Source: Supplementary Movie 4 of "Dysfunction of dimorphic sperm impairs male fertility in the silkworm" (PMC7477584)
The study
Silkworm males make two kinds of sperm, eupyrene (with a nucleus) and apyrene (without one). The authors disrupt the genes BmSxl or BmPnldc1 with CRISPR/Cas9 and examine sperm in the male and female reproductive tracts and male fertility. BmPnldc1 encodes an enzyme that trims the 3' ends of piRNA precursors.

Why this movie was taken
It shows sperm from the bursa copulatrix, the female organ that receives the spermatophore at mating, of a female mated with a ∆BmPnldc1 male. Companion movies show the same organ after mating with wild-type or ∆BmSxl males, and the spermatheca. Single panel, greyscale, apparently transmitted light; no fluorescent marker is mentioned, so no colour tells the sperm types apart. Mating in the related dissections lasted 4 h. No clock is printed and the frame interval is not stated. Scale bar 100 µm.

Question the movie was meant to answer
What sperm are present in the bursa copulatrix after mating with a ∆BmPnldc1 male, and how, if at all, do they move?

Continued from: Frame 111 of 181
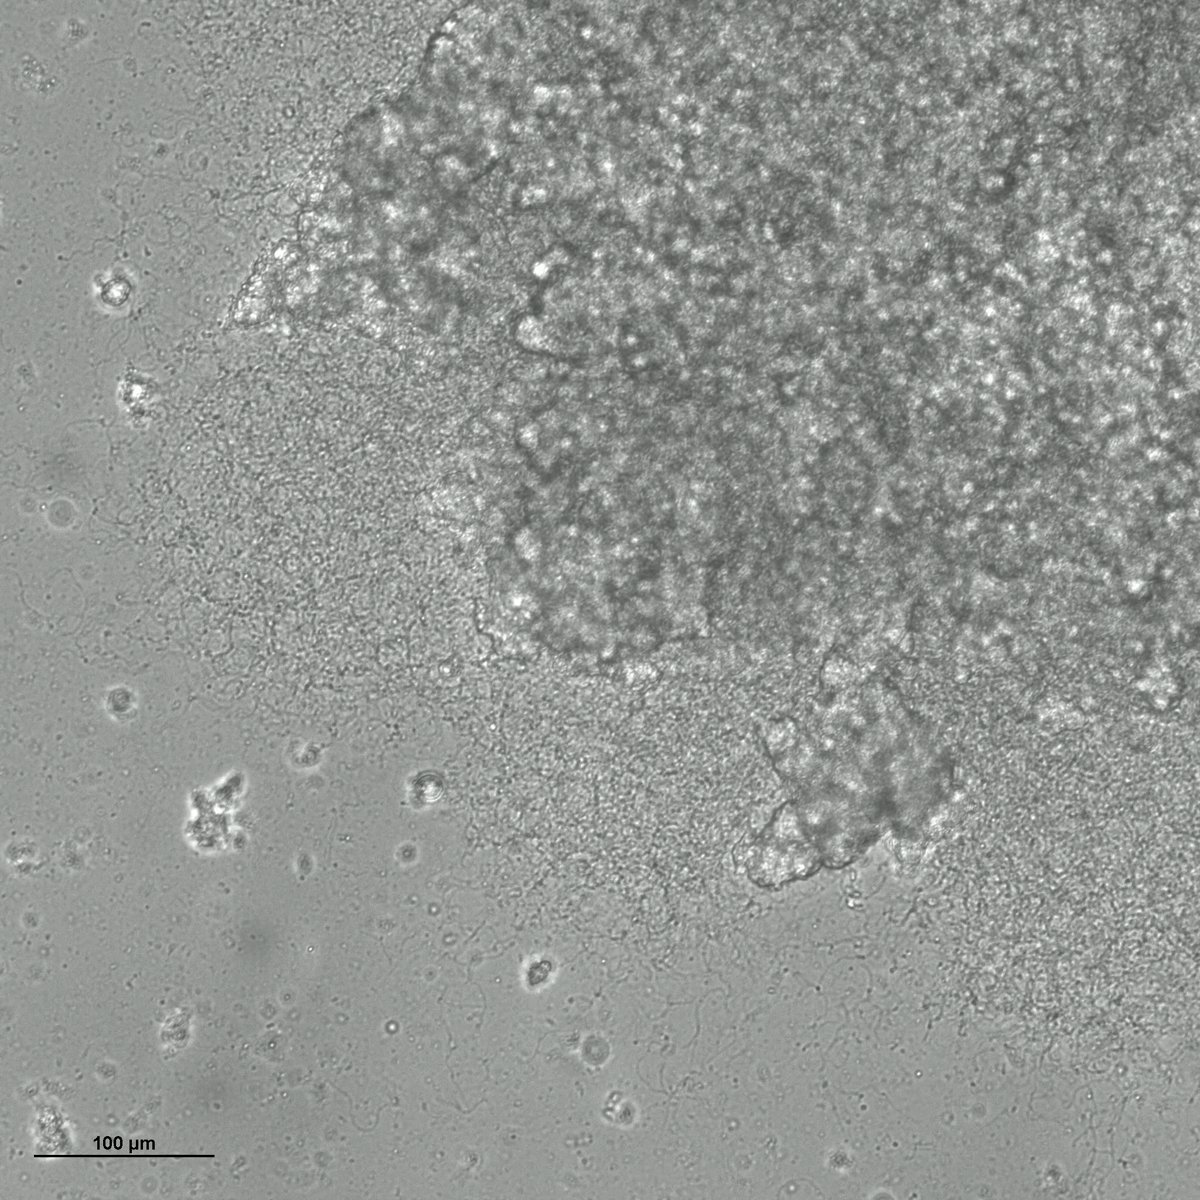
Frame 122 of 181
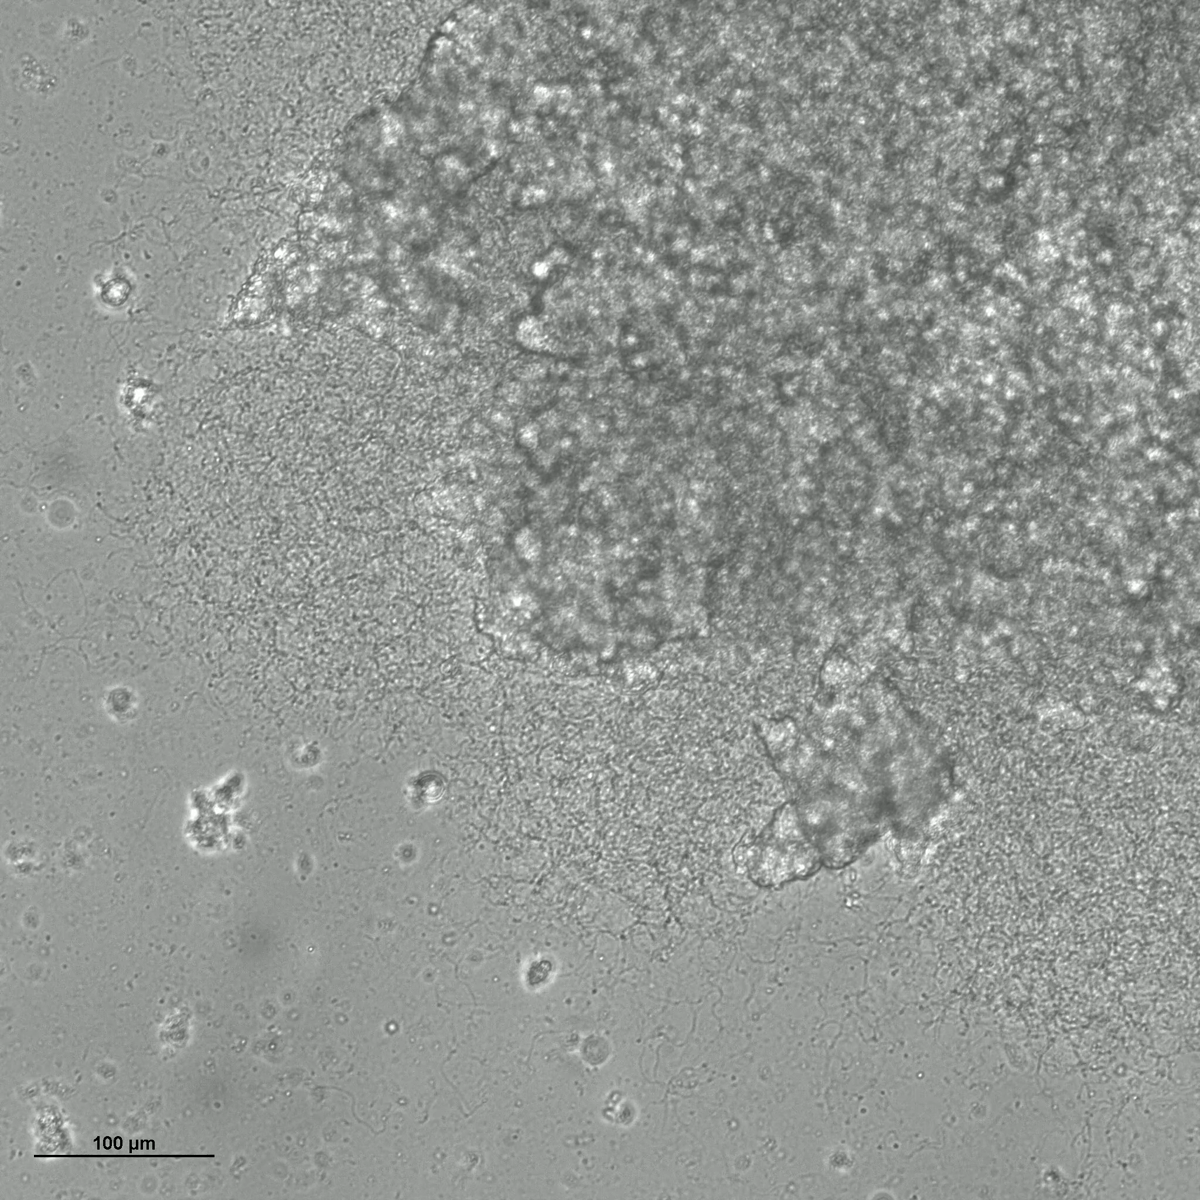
The sperm keep rocking the rounded body, and its roll continues in the direction seen last time. The granular material on its fluid-facing side now stands out as a distinct lobe beside the striped face, while the body's centre moves only about 1 µm and the smaller body stays put. A dark thread now runs from the felt up to the body's felt-facing side. This could be a flagellum attached to it, which would fit the suggested pull, but a sperm merely passing at another depth would look the same.

A second body, bordering the felt farther up beside the main clump, has also shifted by about 2 µm while its neighbour held still, so sperm are probably jostling debris at more than one place. Wavy threads now enter the fluid above the first body, and the curved filament lower on the margin is gone. Earlier incursions like these withdrew, so I would not call this spreading. The clumps still visibly release no bundle.

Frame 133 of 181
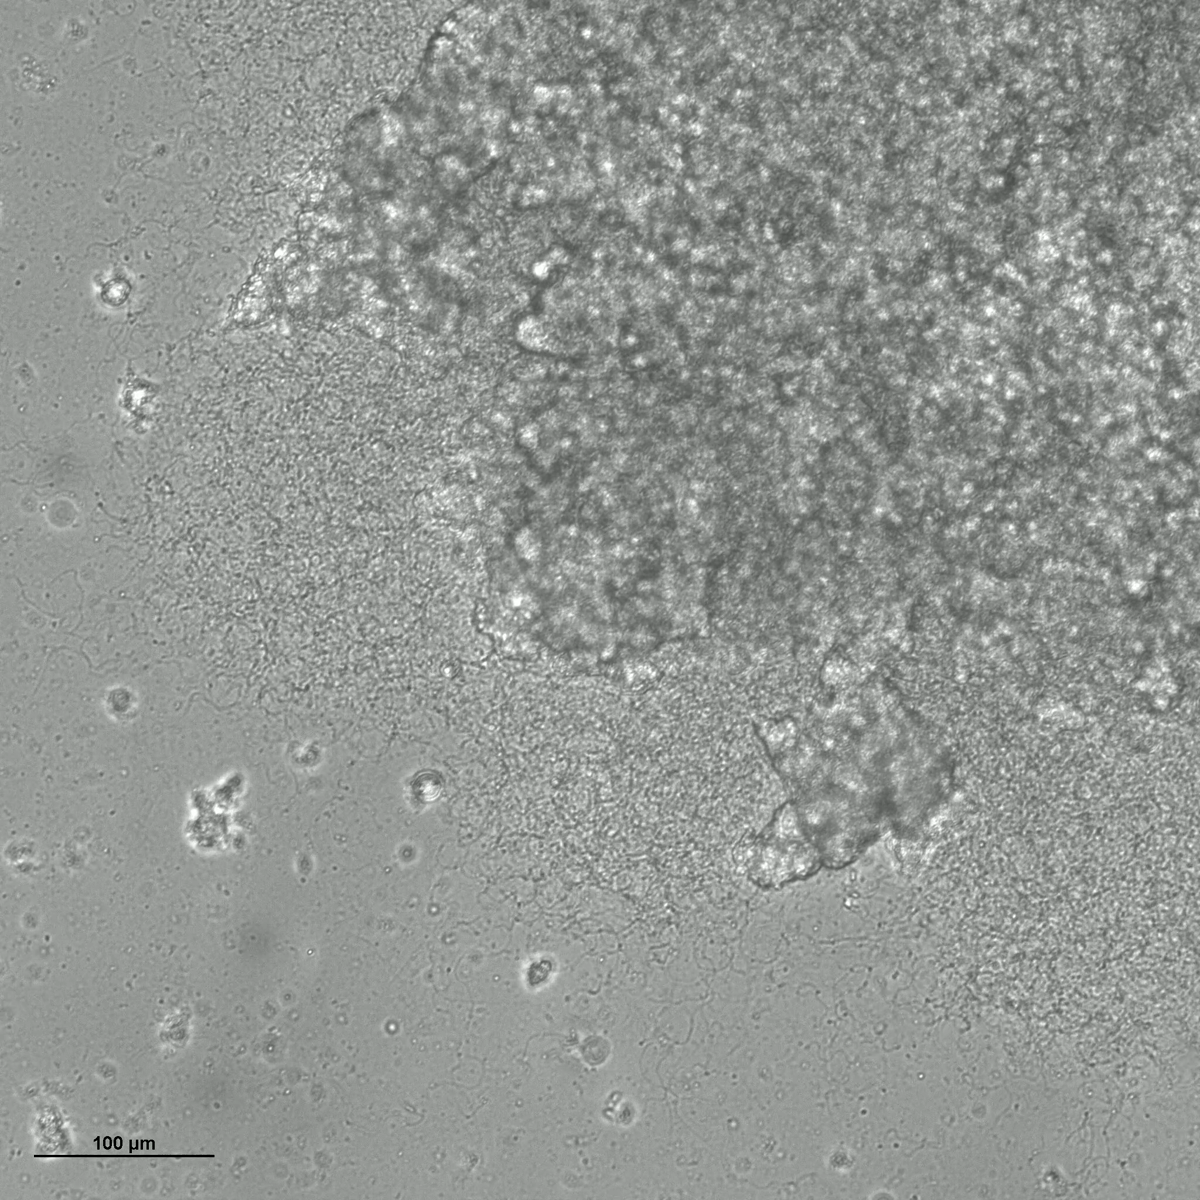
The sperm are rolling the rounded body back the other way: the granular lobe that stood out on its fluid-facing side has narrowed to a rim, and the striped face has shifted about 2 µm over it, while the smaller body keeps its place. This second reversal strengthens the idea of rocking by flagella that push or pull on different sides at different moments. A change in the body's shape could still contribute.

The dark thread that reached its felt-facing side is no longer visible there, so it was more likely a passing sperm than a lasting tether, though it could have left the focal plane. Above the body, a long filament now arcs through the fluid into the felt, and another thread loops around the bright granule, which has barely moved. Motility therefore persists without obvious decline, but the felt's margin makes no lasting advance and the clumps visibly release no bundle.

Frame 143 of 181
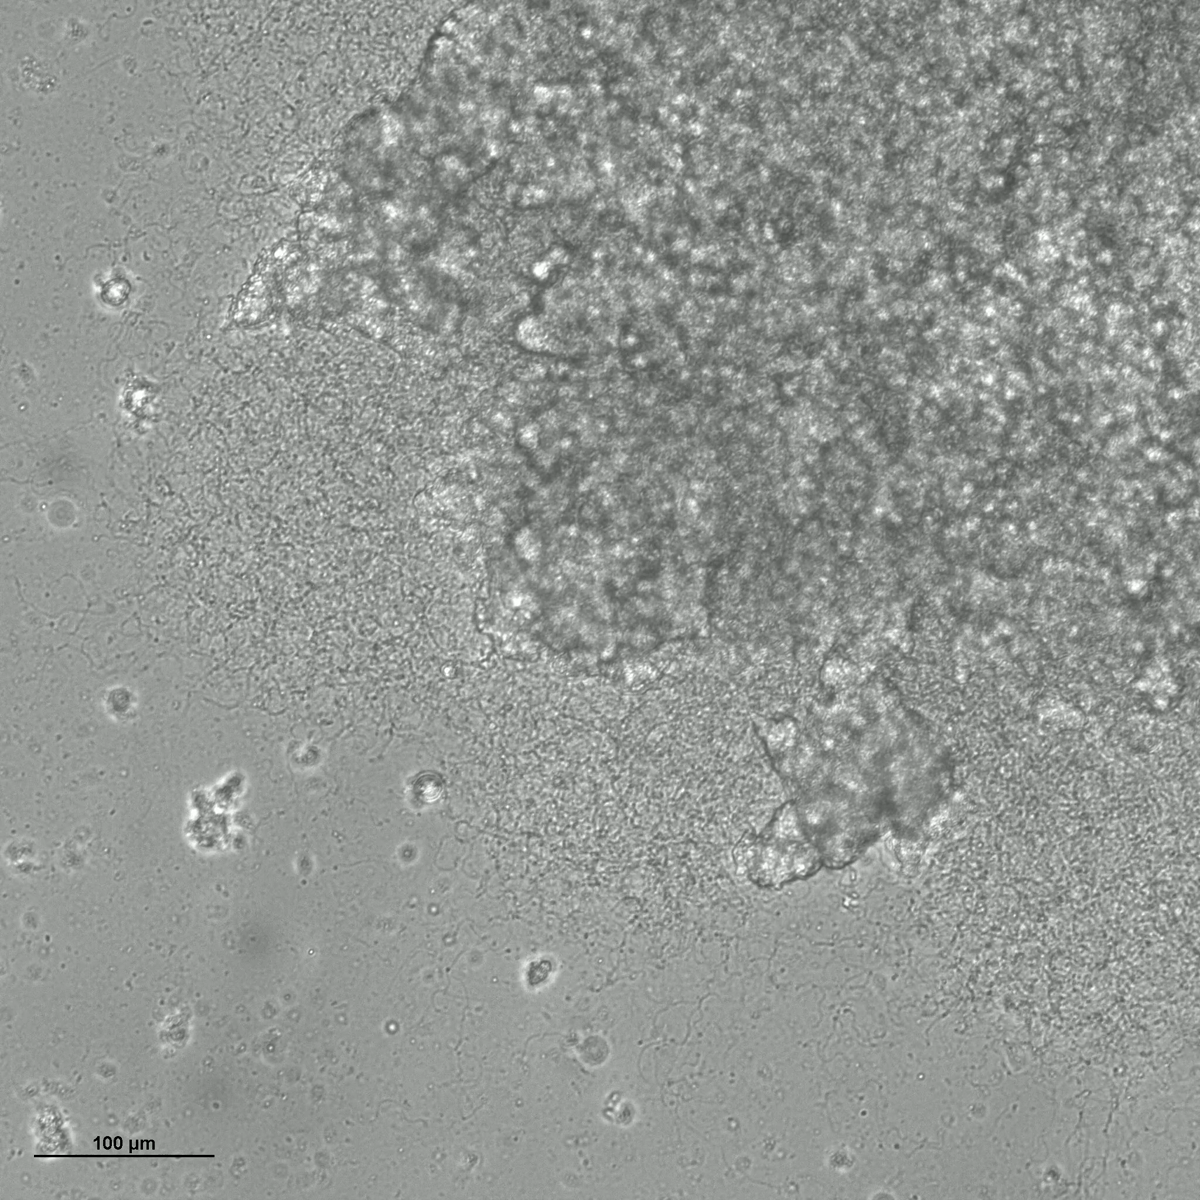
The flagella keep bending, and beside the lower felt margin one now appears to curl into a loop about 10 µm across, joined to a thread that runs back into the felt. Strong local bending of one flagellum would produce this, but two crossing threads or a small vesicle lying over a thread could look the same. Nearby, another filament arches into the fluid beside the smaller body. The arc above the rounded body and the loop around the bright granule are gone, so neither was a lasting structure.

The rounded body moves only about 1 µm toward the felt, and its granular lobe is slightly wider again. That would fit continued weak rocking, but it is too small to count as a third reversal. The smaller body and the granule stay almost in place, which again argues against flow.

Some sperm therefore remain motile, yet the felt gains no lasting ground and the clumps release no visible bundle.

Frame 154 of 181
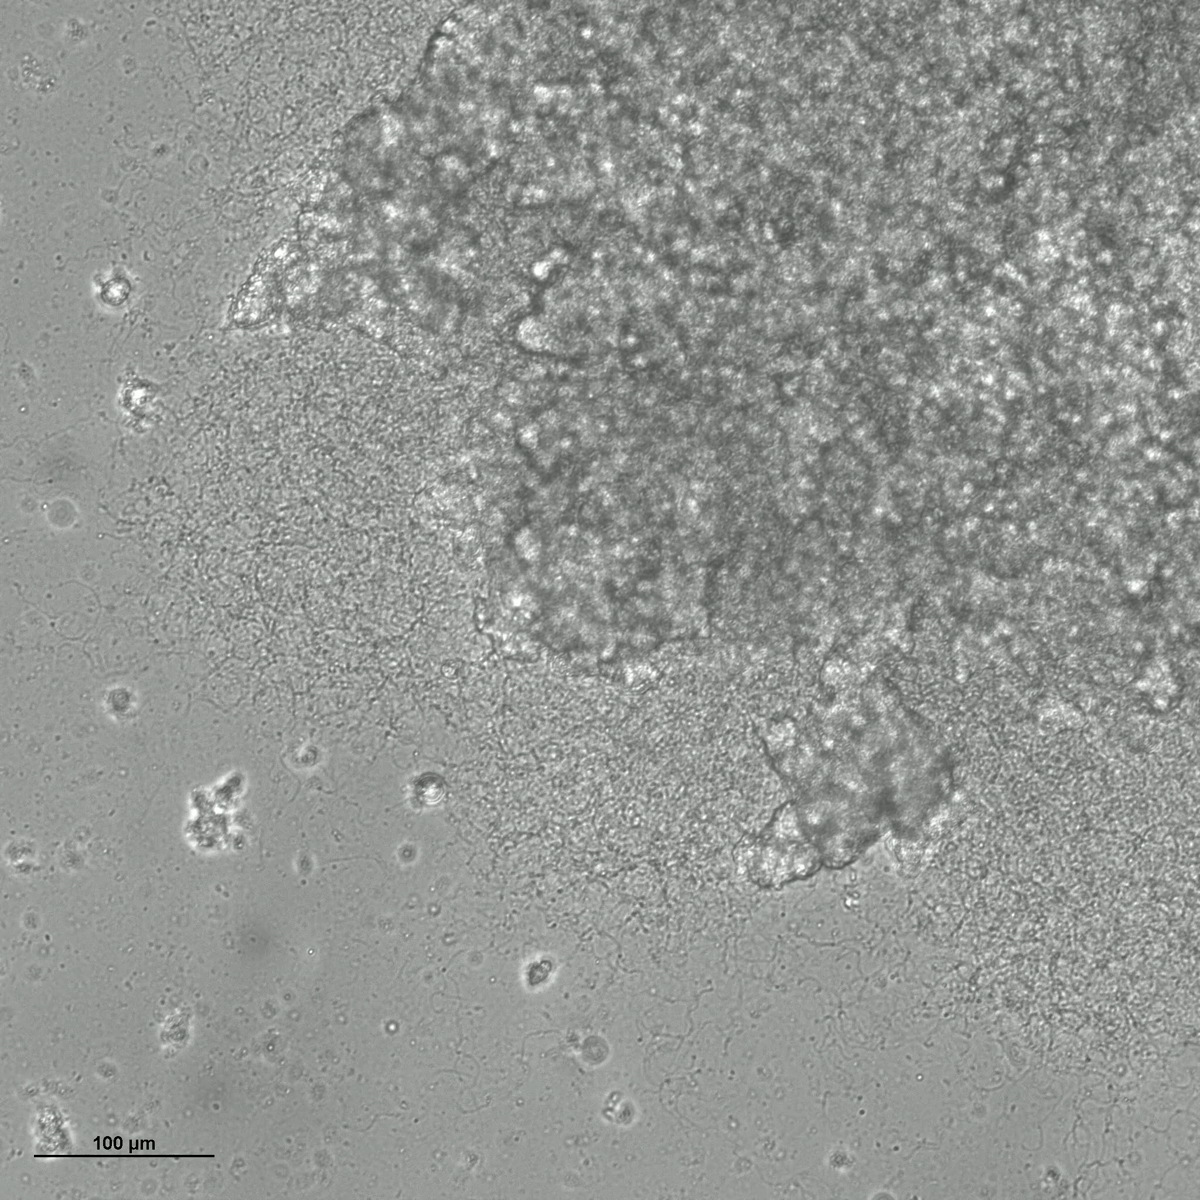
The beating sperm still reshape the felt's fringe, and the curled loop beside its lower margin has opened or left the focal plane. Its short life fits one flagellum bending tightly, or two threads crossing, better than a stable vesicle lying over a thread. The filament that arched beside the smaller body is also gone. Above the rounded body, threads now curve through the fluid, and a small bright granule sits near them; sperm may have carried it there, or it may have come into focus.

On the body's fluid-facing side, a faint, winding filament now reaches almost to its surface. Flagella can therefore approach it from outside the felt too, so a push from the fluid remains a reasonable alternative to a pull from within. The body moves only about 1–2 µm toward the felt, while the smaller body stays put.

Motility persists, but the margin makes no lasting advance and the clumps visibly release no bundle.

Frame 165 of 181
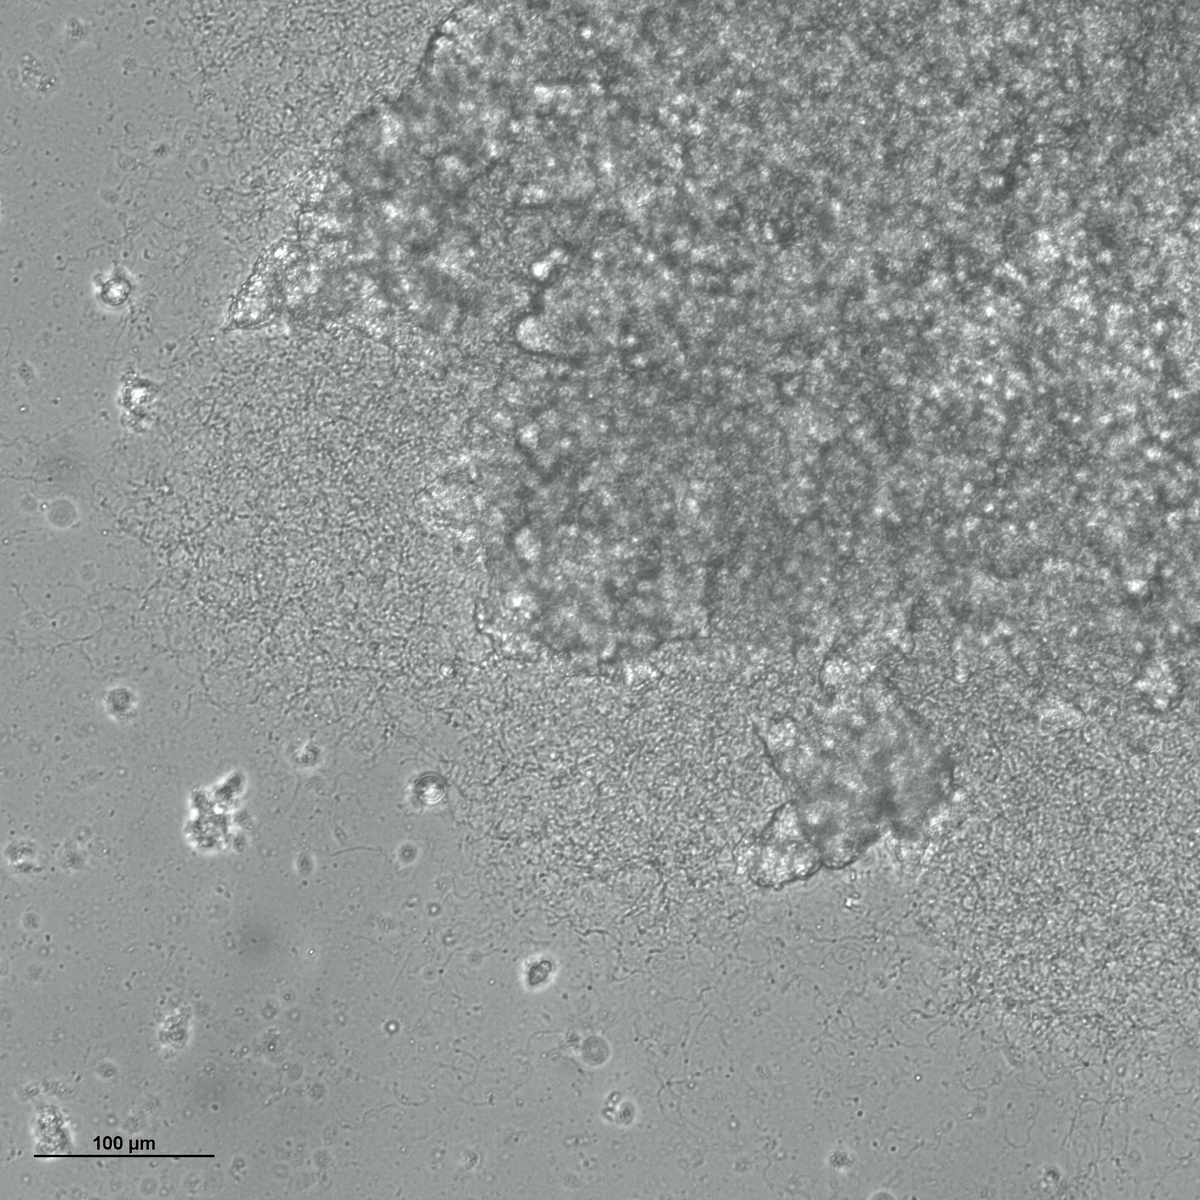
The sperm keep beating, and this time the rounded body hardly responds: it stays within about 1 µm of its last place and keeps its striped face and granular rim, while threads around it change course. Contacts with individual flagella are probably too brief, or too evenly opposed, to move it.

A thread now slants from the body's felt-facing side into the felt. Like the earlier dark thread, it could be an attached sperm or one passing at another depth. The winding filament that approached from the fluid is gone, and a longer, smoother one lies beside the smaller, stationary body.

The small bright granule that appeared above the body has vanished, and the one in the felt is no longer distinct. Flagella may have displaced them or they may have left focus, so I would not count the first as cargo carried by sperm.

Motility persists without lasting spread or visible bundle release.

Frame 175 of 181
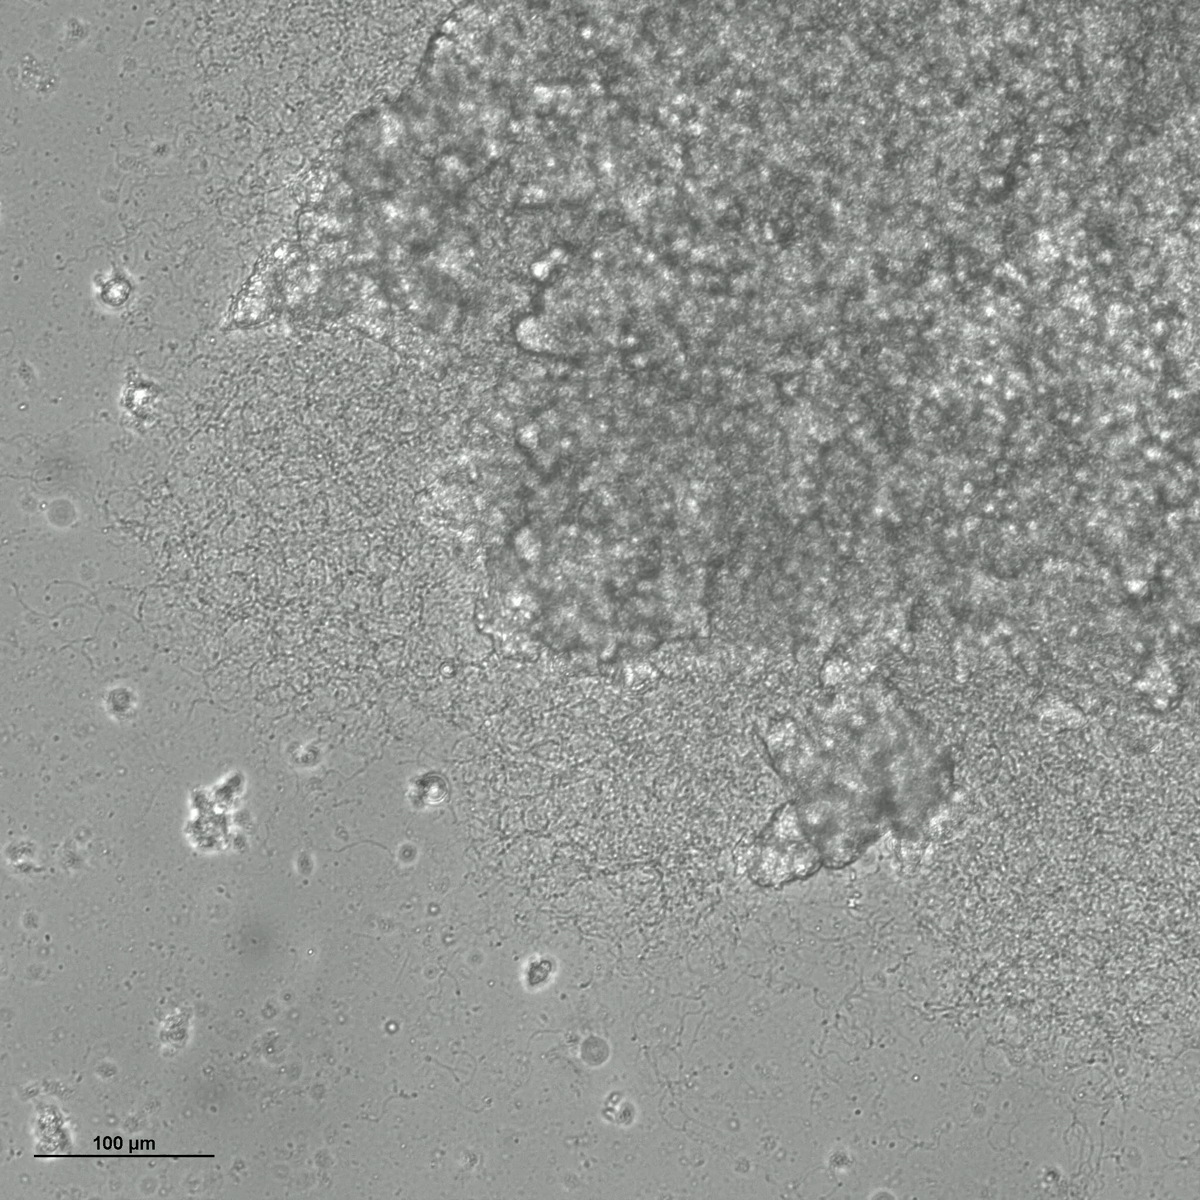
The sperm rock the rounded body again: its granular lobe stands out more broadly beside the striped face, which shifts 1–2 µm toward the felt while the smaller body stays put. This reverses the earlier narrowing of the lobe, so alternating pushes and pulls from flagella explain it better than a steady turn, although a change in the body's shape could contribute.

A thread now appears to hug its felt-facing side and continue below it, in place of the one that slanted into the felt. This could be a flagellum touching or stuck to the surface, but passing at another depth remains possible. The second body, higher along the felt, also creeps about 1 µm toward the felt while its neighbour holds still, supporting local jostling.

The long filament beside the smaller body has bent into a higher arch, and a bright granule is distinct in the felt again, so its earlier disappearance was probably loss of focus. Motility persists, without lasting spread or visible bundle release.

